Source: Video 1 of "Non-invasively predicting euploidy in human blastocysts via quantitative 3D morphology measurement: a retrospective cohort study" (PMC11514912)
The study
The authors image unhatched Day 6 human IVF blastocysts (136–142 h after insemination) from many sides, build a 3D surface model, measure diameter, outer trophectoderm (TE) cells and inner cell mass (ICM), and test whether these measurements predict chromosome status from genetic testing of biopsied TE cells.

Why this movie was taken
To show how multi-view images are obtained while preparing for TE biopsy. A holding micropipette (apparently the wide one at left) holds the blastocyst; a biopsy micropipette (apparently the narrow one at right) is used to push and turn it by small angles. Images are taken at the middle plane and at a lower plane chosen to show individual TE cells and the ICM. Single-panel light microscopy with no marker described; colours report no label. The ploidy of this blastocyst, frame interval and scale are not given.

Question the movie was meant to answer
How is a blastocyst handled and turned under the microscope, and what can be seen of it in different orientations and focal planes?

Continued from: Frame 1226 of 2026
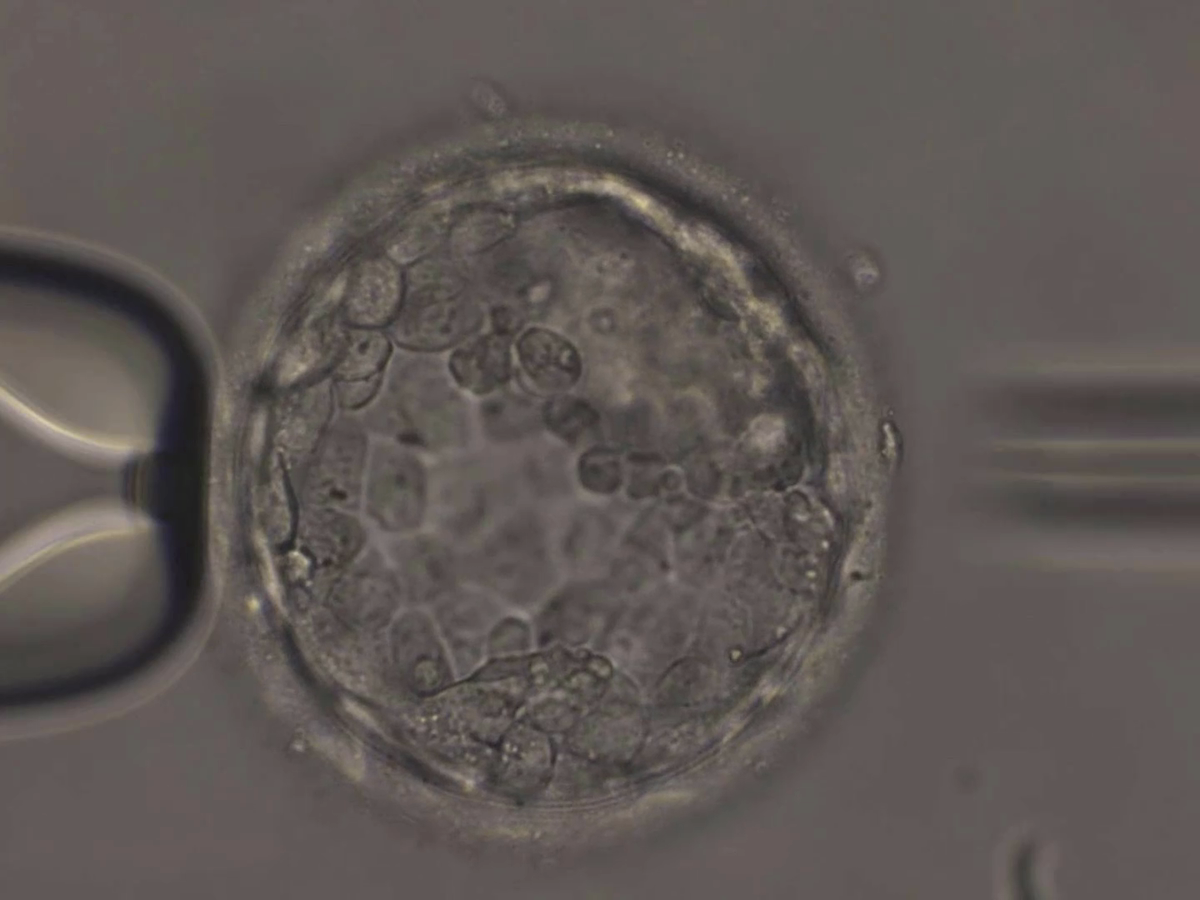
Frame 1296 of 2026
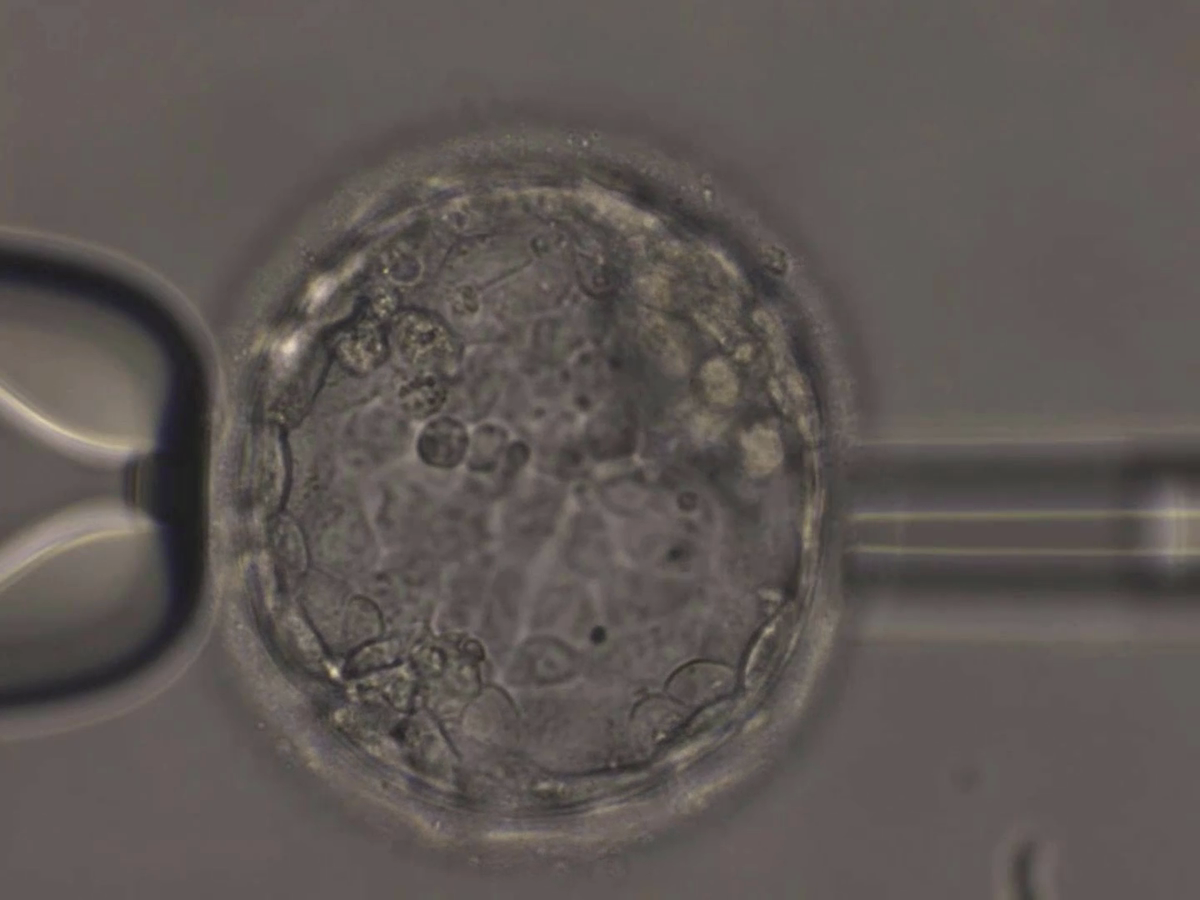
The blastocyst completes two more pushes and rolls, of about 22° and 15°, recovering after each, and the biopsy pipette is now back against its zona. The turn separates structures that had overlapped. The chain of round bodies travels with the trophectoderm (TE) mosaic toward the holding pipette, keeping its order, while the hazy mass narrows against the opposite rim, confirming that they lie on opposite walls. The chain's granular, vacuolated members still look like excluded or degenerating cells attached near the TE.

The mass, probably ICM coming toward profile, shows bright rounded units that may be out-of-focus cells or vesicles. Beside it, a thin straight strand links two small bodies. Cytoplasmic strings are described in other human blastocysts between ICM and the TE opposite (PMC9366165), but neither end of this strand is seen on the ICM, so a TE cell edge is at least as likely.

A particle on the zona shifts too, suggesting that zona and embryo turn together. The lobed TE cluster rolls toward the holding pipette, and curved TE cells appear opposite. The cavity stays open.

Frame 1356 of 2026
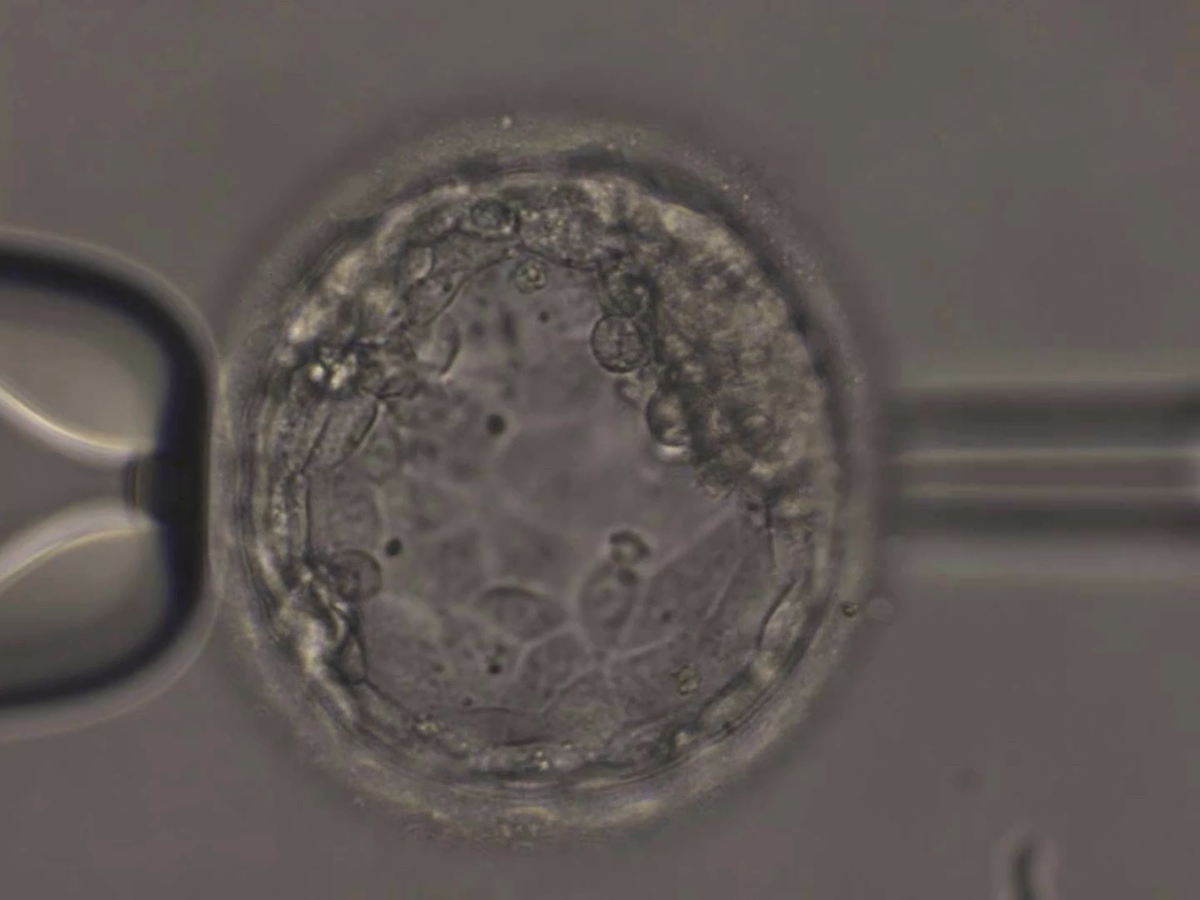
Two more pushes roll the blastocyst until its inner cell mass (ICM) comes into profile: a thick, granular mound of tightly packed cells seated on the biopsy-side wall. This supports reading the earlier hazy mass as ICM on the far wall, and its apparent thinning as a change of view. Several smooth, rounded cells bulge from its cavity-facing edge. In other human blastocysts, hypoblast comes to line this face only around late Day 6 to Day 7 (PMC10233721), so sorting may still be incomplete here; loosely attached or dying cells could look the same without a marker.

The embryo has now been rolled through about one full turn. The wall in focus is the first TE wall again, swung by nearly 80° in the viewing plane: the same oval TE cell with its vesicle-like body and dark partner, the same two dark dots and the same polygonal borders. The cells have kept their neighbours, so this patch shows no division or rearrangement, and the attached bodies have stayed put through the handling. Oval outlines within some cells may be nuclei.

The chain of round bodies and the lobed TE cluster move toward the holding-side rim, where the chain can no longer be traced individually. The wall flattens slightly under the second push, then rounds up, with the cavity open.

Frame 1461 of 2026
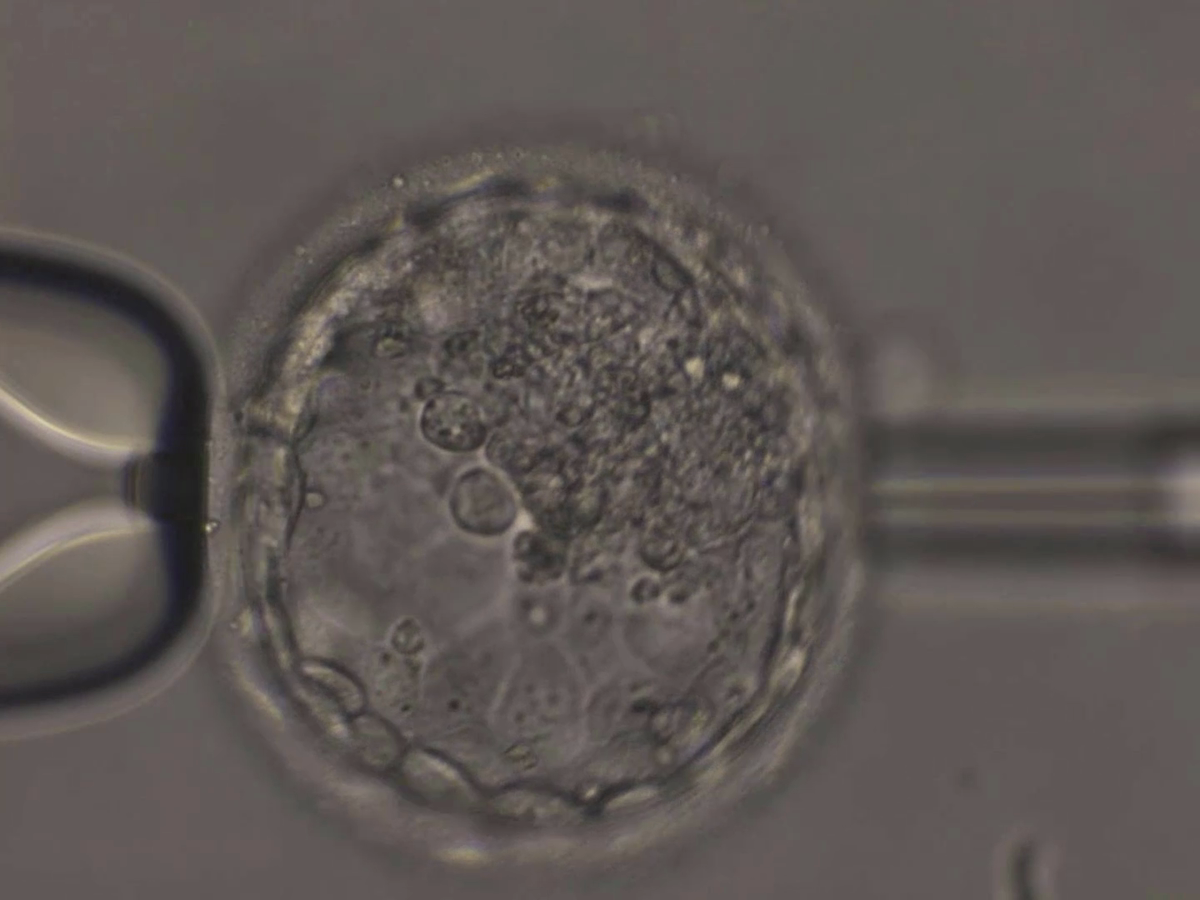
The blastocyst is pushed three more times, and its inner cell mass (ICM) swings from profile into a broad, oblique view. Only two pushes turn it, by about 23° each; the middle one squeezes the embryo but shifts it by only a few degrees, so pressing alone does not roll it. The ICM now spreads as a coarse, granular field over much of the cavity; turning and focus explain this, because cells cannot grow that fast. It travels toward the holding pipette with the trophectoderm (TE) and a small cluster of round bodies, so it now lies on the same hemisphere as the focused wall, well off the present roll axis.

Two smooth, round cells at its leading edge, the ones that bulged from the profile, keep their order and spacing through both rolls, which favours attachment to the ICM over floating free. One contains several vacuole- or granule-like inclusions. They could be hypoblast or poorly integrated, dying cells.

Convex TE cells now scallop the rim away from the ICM, and the thick clusters beside the holding pipette give way to a thinner wall. The embryo flattens and rounds up again, with its cavity open.

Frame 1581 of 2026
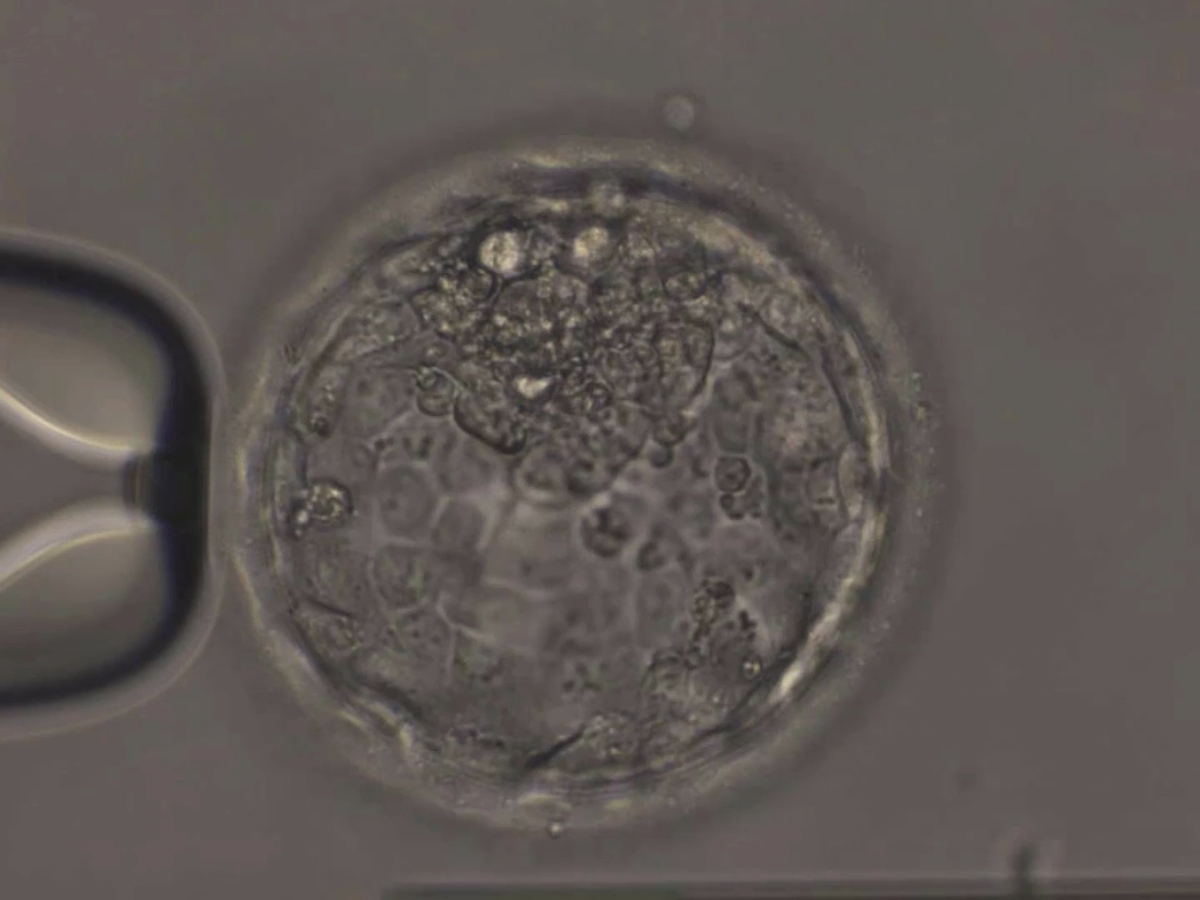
The blastocyst turns as one unit, first by further rolling and then by a clockwise swing in the viewing plane. Pushing carries the inner cell mass (ICM) to the holding side. With the biopsy pipette moved to the lower flank, the ICM, its two round cells and a granular body near the trophectoderm (TE) then all swing by roughly 70°. A particle on the zona appears to do the same, so zona and embryo probably turn together.

The two round cells keep their spacing but look brighter and more granular near the rim. Changed depth and light path explain this better than sudden degeneration. They now lie on the rim side of the ICM, so I correct my "cavity-facing" placement: the ICM margin is likelier, and a hypoblast reading is weaker.

Beyond the ICM's lobed edge, the TE shows close-fitting polygons with rounded, nucleus-like outlines inside some. The embryo is round again, with its cavity open and no tear, so repeated handling has caused no visible collapse.

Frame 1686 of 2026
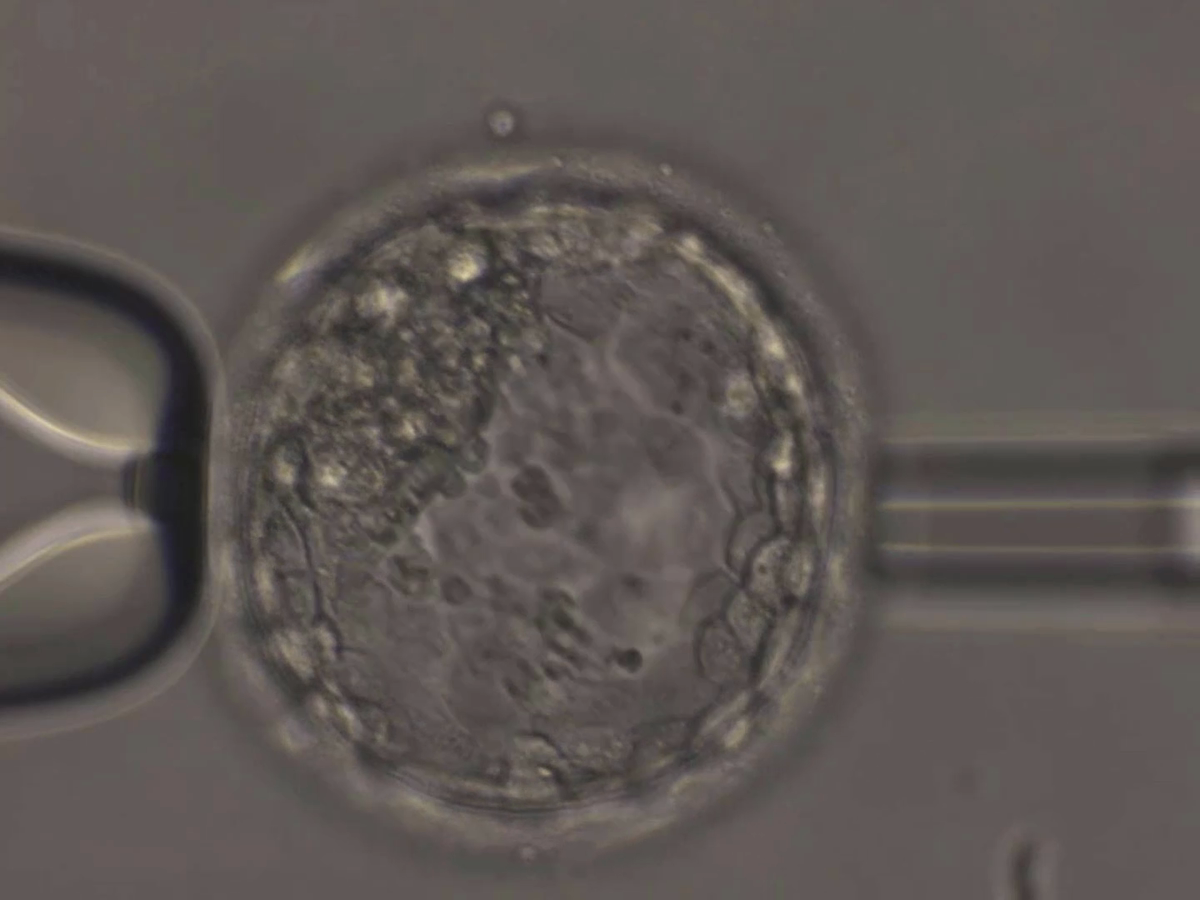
Two pushes roll the blastocyst so that its inner cell mass (ICM) gathers against the holding-side wall and a broad trophectoderm (TE) field takes its place. In routine biopsy, this leaves TE, rather than the future fetus, facing the biopsy pipette. The ICM narrows from a wide field to a dense band because it turns toward profile, not because it shrinks. Its two bright round cells still ride with the rim-side part, and small bead-like bodies stay along its opposite edge, so both are probably attached, as rounded cells or fragments.

A pair of dark bodies and a granular cluster travel with the TE toward the holding pipette without scattering, and a zona particle shifts the same way, again fitting joint rotation. On the biopsy side, rounded TE cells now scallop the cavity edge in profile, one of them granular.

The embryo rounds up after the second push and narrows slightly under renewed contact, with the cavity open and no visible tear.

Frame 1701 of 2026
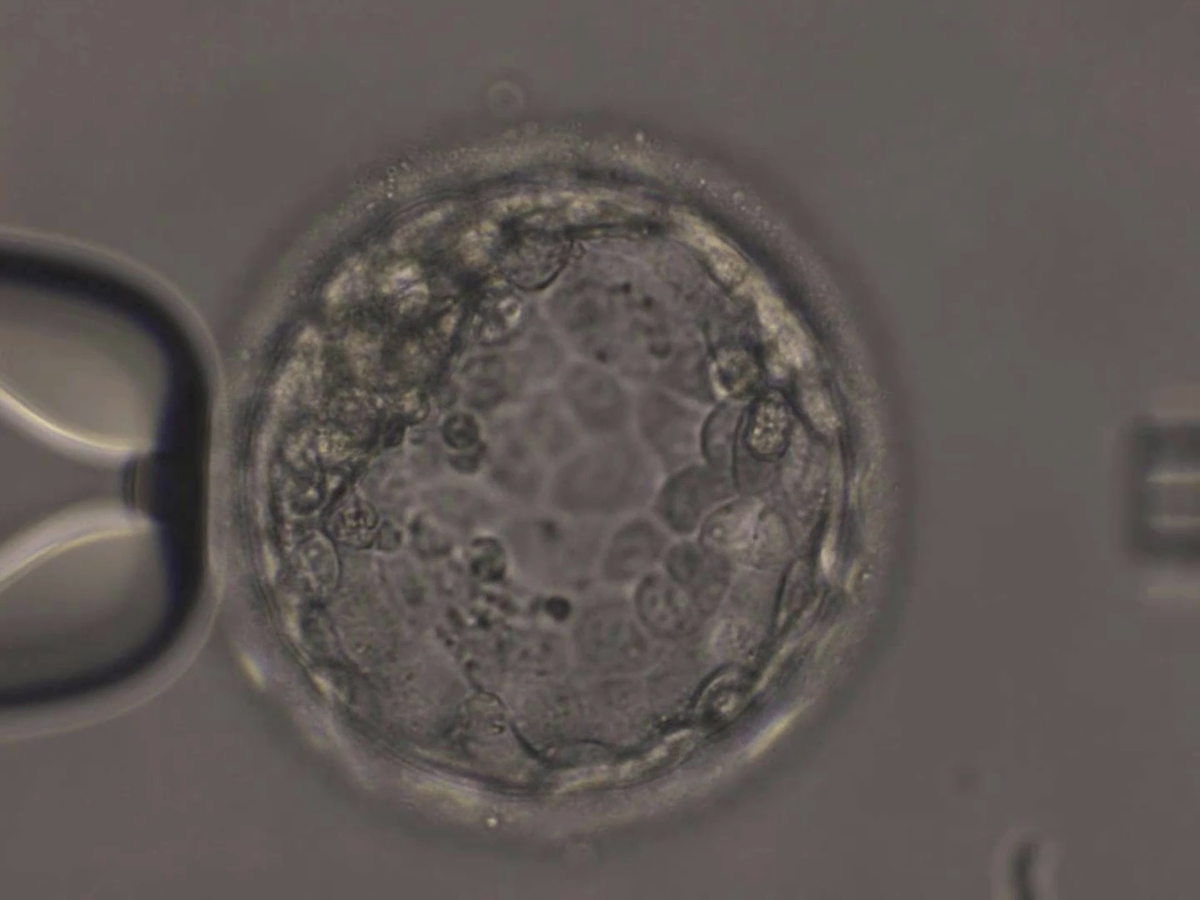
The blastocyst takes one quick roll, then rounds up and holds still as the biopsy pipette withdraws. The paired dark bodies and the small dark body near the lower trophectoderm (TE) shift toward the holding pipette by nearly the same distance and direction, strengthening the case that they are attached to the wall.

The TE is now clear as close-fitting polygons, several with a rounded outline inside that is probably the nucleus. The scalloped cells at the biopsy-side rim have come partly face-on as smooth, domed cells bordering this flatter sheet, so their bulge is largely a matter of viewing angle. Next to them are a ring-like body and a cell-sized oval packed with granules. The oval could be a lipid- or vacuole-rich cell or a degenerating one.

The inner cell mass (ICM) turns further into a hazy, narrower band against the wall, and its two bright round cells can no longer be followed confidently. The cavity stays open, with no visible tear.

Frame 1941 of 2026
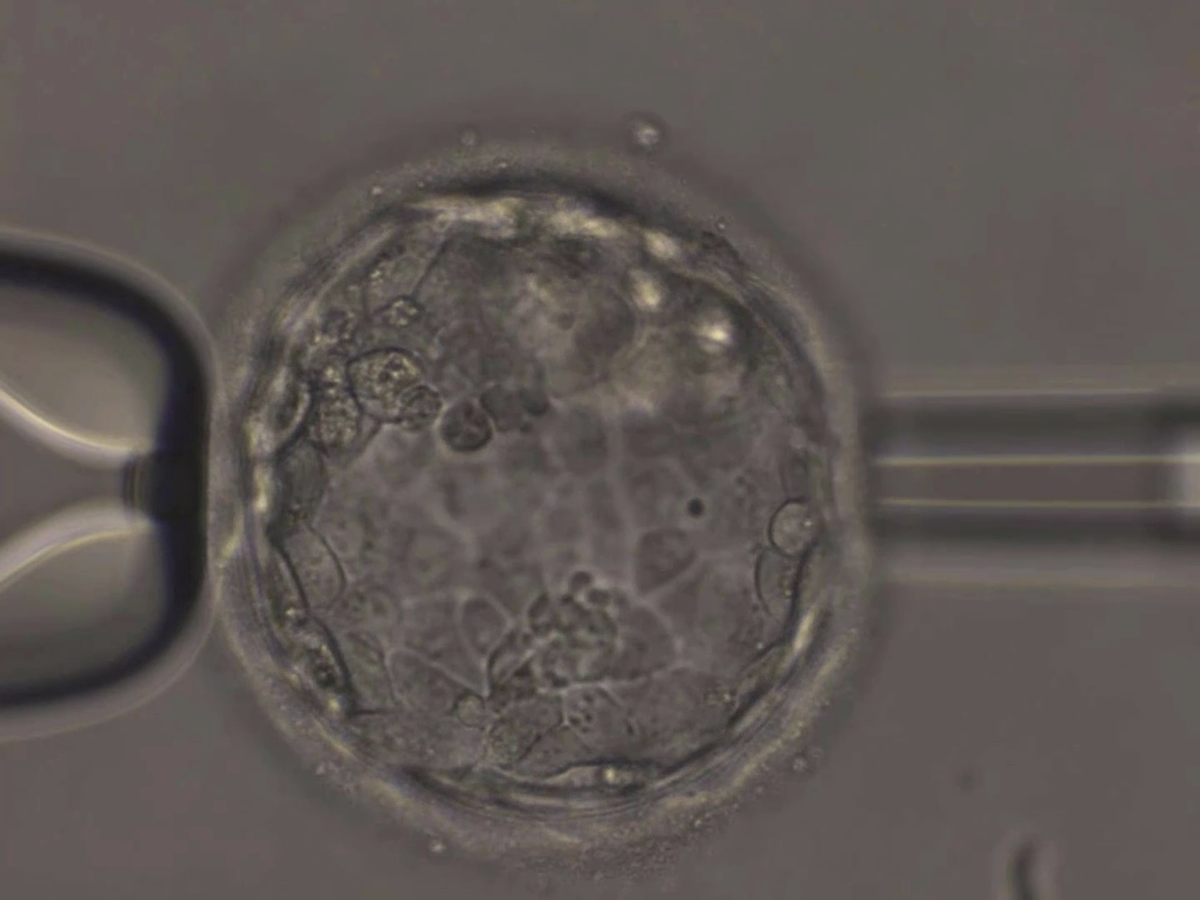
The blastocyst is rolled by seven more pushes of roughly 15–23° each, and the inner cell mass (ICM) leaves the holding side and crosses the far wall. It can be followed as a haze that drifts toward the biopsy side while the focused trophectoderm (TE) travels the other way, as before, so the haze with bright, out-of-focus spots is the ICM seen through the cavity.

In front of its edge lie granular or vacuolated round bodies: the ring-like body and granular oval I noted last lead this group. They move toward the holding pipette in the same order, as does a lobed cluster over the TE. This is the same chain and the same TE patch as before. One full turn on, its vacuolated and dark bodies, the polygons beneath them and the lobed cluster all return in the same arrangement, tilted by about 35° in the viewing plane. The bodies are therefore lastingly attached, and no cell in this patch has visibly divided or changed neighbours. Excluded and dying cells remain indistinguishable.

The strongest push flattens the embryo at both contacts; it rounds up on release before renewed contact. The open cavity and continuous TE polygons again fit a sealed, elastic shell.

